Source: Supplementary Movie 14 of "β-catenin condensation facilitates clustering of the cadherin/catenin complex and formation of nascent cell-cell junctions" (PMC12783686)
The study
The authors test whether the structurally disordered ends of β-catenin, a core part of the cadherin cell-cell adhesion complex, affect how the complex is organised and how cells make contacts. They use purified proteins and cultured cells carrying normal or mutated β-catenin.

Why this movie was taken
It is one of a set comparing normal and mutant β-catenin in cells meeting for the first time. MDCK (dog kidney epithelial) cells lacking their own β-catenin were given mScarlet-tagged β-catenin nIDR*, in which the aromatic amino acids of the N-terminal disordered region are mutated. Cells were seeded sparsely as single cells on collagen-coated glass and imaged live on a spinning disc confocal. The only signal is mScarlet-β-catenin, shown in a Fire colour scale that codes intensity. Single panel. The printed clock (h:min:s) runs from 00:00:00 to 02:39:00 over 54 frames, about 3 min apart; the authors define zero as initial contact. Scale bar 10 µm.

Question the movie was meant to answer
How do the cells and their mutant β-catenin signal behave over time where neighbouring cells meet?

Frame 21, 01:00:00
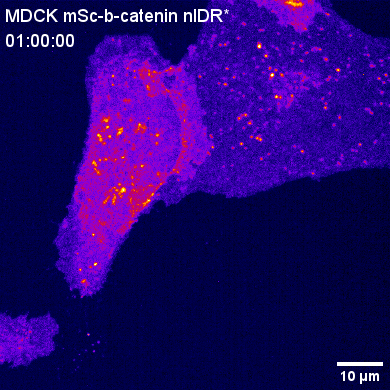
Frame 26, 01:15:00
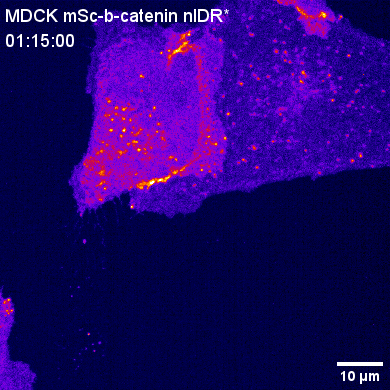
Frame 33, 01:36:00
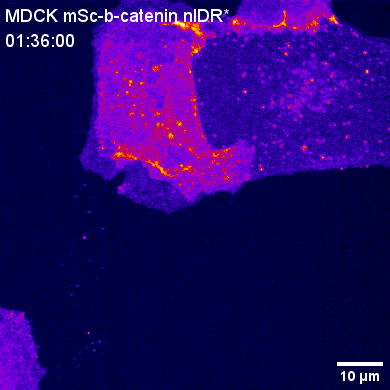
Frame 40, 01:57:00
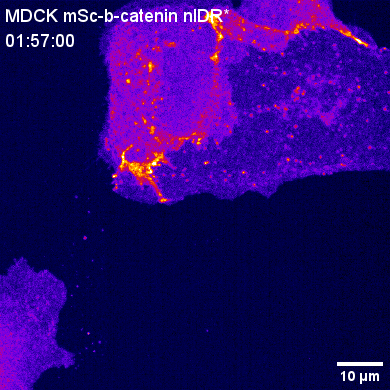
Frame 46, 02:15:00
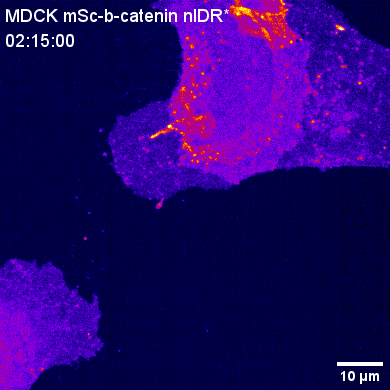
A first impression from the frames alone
Mutant β-catenin repeatedly condenses from a broad patch into narrow bright strands, often where an edge is pulled in. Seen: a patch several micrometres wide at the upper contact end at 1:06 becomes narrow, much brighter strands by 1:12. A diffuse patch at 0:30 becomes strands by 0:36. The lower band becomes an intense branched cluster by 1:57 as the corner retracts, then an intense spot at 2:00 and prongs or a strand at 2:06 to 2:15. Known: cadherin-catenin clustering is sensitive to actin and tension. Inference: when condensation through the N-terminal disordered region is impaired, mechanical crowding or actin bundling may still concentrate the complex, giving transient strands instead of a maintained line. Not every episode has a clear retraction beside it.

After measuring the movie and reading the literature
Bright strands form with normal protein too
At several places where two cells meet, a broad patch of a mutated adhesion protein turns into narrow bright strands, but normal protein does the same in both control movies examined, so the change is probably ordinary contact remodelling and not something created by the mutation.

When two epithelial cells meet, thin sheets of membrane overlap and cadherin with its catenins collects there. The first reader saw β-catenin with a mutated N-terminal disordered region change repeatedly from a broad patch to narrow bright strands, and proposed that mechanics gather the protein when condensation is impaired.

Two tests go against that proposal or cannot be done. Wild-type cells make the same strands in 2 of 2 movies opened. And no actin, myosin or inhibitor was imaged, so the cause is untested.

The change itself is real in 3 of 3 named episodes. Net compaction is measured in two. The upper patch goes from 34.6 to 27.5 µm² with 16% more signal, though 65% more at a stricter cut. The lower region brightens to saturation while its area falls from 103 to 70 µm²; its brightest component first grows by merging. The early episode is net gain of signal. Bleaching, scaling and repeated frames do not explain this.

Only the lower corner clearly coincides with retraction, and there brightening starts earlier and fades while retraction goes on. The upper contact end had been extending. Across all edges the association is slight.

In wild-type Movie 11 the end patch narrows from 3.5 to 2.1 µm as it brightens. In wild-type Movie 15 a contact narrows from 3.9 to 3.1 µm in one 3 min step with about 10% less signal, although over 30 min it mainly gains signal. cIDR* Movie 18 shows the clearest narrowing, 3.5 to 1.4 µm, as a bridge is drawn thin. cIDR* Movie 12 forms a line mainly by growth. IDRs* Movie 13 shows no case. The best reading is ordinary contact remodelling, part gathering, part recruitment, and perhaps part geometry as an overlap becomes a steep wall.

Strand lifetime is the one open difference. Both wild-type sites stay bright to the last frame (from frame 9 of 44 and 14 of 23), while nIDR* sites are bright for runs of 3 to 9 frames. But this is one nIDR* cell pair, and cIDR* Movie 12 stays bright for 27 frames, so it is not a general effect of these mutations.

The paper describes wild-type linearisation and pictures patch-to-strand in Fig. 6E without discussing it. Fig. S6 shows expression differing between lines, plakoglobin still at junctions, and continuous nIDR* junctions at 24 h. Tip accumulation of E-cadherin in MDCK doublets, and the need for myosin II in junction elongation, are already published. What is left is that nIDR* and cIDR* β-catenin can still join such strands.

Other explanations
(a) Reader's version: impaired condensation leaves a mechanical route that makes transient strands in place of a line. Seen for it: with a fixed-box test (area above 130 at least 1.5 µm²), nIDR* sites are bright for shorter runs (upper end frames 24-26, before title overlap; lower band 25-28, 31-34, 36-44) than wild-type sites (Movie 11 frames 9-44; Movie 15 frames 14-23; both still bright at the last frame). Against: wild type makes the same strands (2 of 2 movies); cIDR* Movie 12 stays bright in frames 19-45, like wild type; one nIDR* movie, fixed boxes and moving cells, different brightness between movies. Mutant-specific mechanism about 0.07; shorter lifetime in nIDR* only, about 0.2.
(b) Geometry: an oblique overlap turns into a steep wall seen edge-on in one plane. For: signal roughly conserved in the upper (low cut) and lower episodes and in Movie 15 frames 16-17. Against: prongs and the bridge strand are not simple walls. Main cause about 0.25; not testable without z-stacks.
(c) Focus, bleaching, scaling or repeated frames: about 0.02, checked. Saturation truncates maxima.
(d) Residual condensation through the intact C-terminal region, or wild-type plakoglobin (junctional in the knock-out): untested, compatible with the best explanation.

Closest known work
Nearest: PMC6756789 (opened, passages). MDCK doublets: GFP-E-cadherin accumulates at junction tips, as previously described; myosin II activity is needed for elongation and stability; dynamic retraction-elongation; NMIIB loss widens the overlap zone with β-catenin. Same cell type, site and time scale. Left as new: only that nIDR* and cIDR* β-catenin still gather into such strands.
PMC6119192 (opened, passages): diffuse VE-cadherin in junction-based lamellipodia, then a new junction at the front. Differs: endothelium, no such mutant.
PMC7140442 (opened, passages): EGF-treated IAR-20 cells; contact zones widen from about 1 to 3-5 µm and clusters grow by contractility into unstable junctions. Differs: growth factor, wild-type protein.
PMC4661603 (listing only, not opened): tensile focal adherens junctions.
PMC12783686 (source, opened).

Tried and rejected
Skeleton width with fixed thresholds: about 1 µm throughout, uninformative because patches break into speckle. Whole-edge velocity against brightness: weak and mixed with free tips and vesicles. Automatic outline of the bright cell: fails after frame 41. Fixed-box persistence: lower-band runs at frames 5-8 and 17-18 and all Movie 13 runs come from vesicles or cell bodies, and the upper run at 32-36 is contaminated by title text, so these were not used. Movie 12 after frame 45: the line leaves the box. Movie 18 mask switches object at frames 34-35; only 36-43 used. Searches for the classic MDCK E-cadherin-GFP papers did not return them.

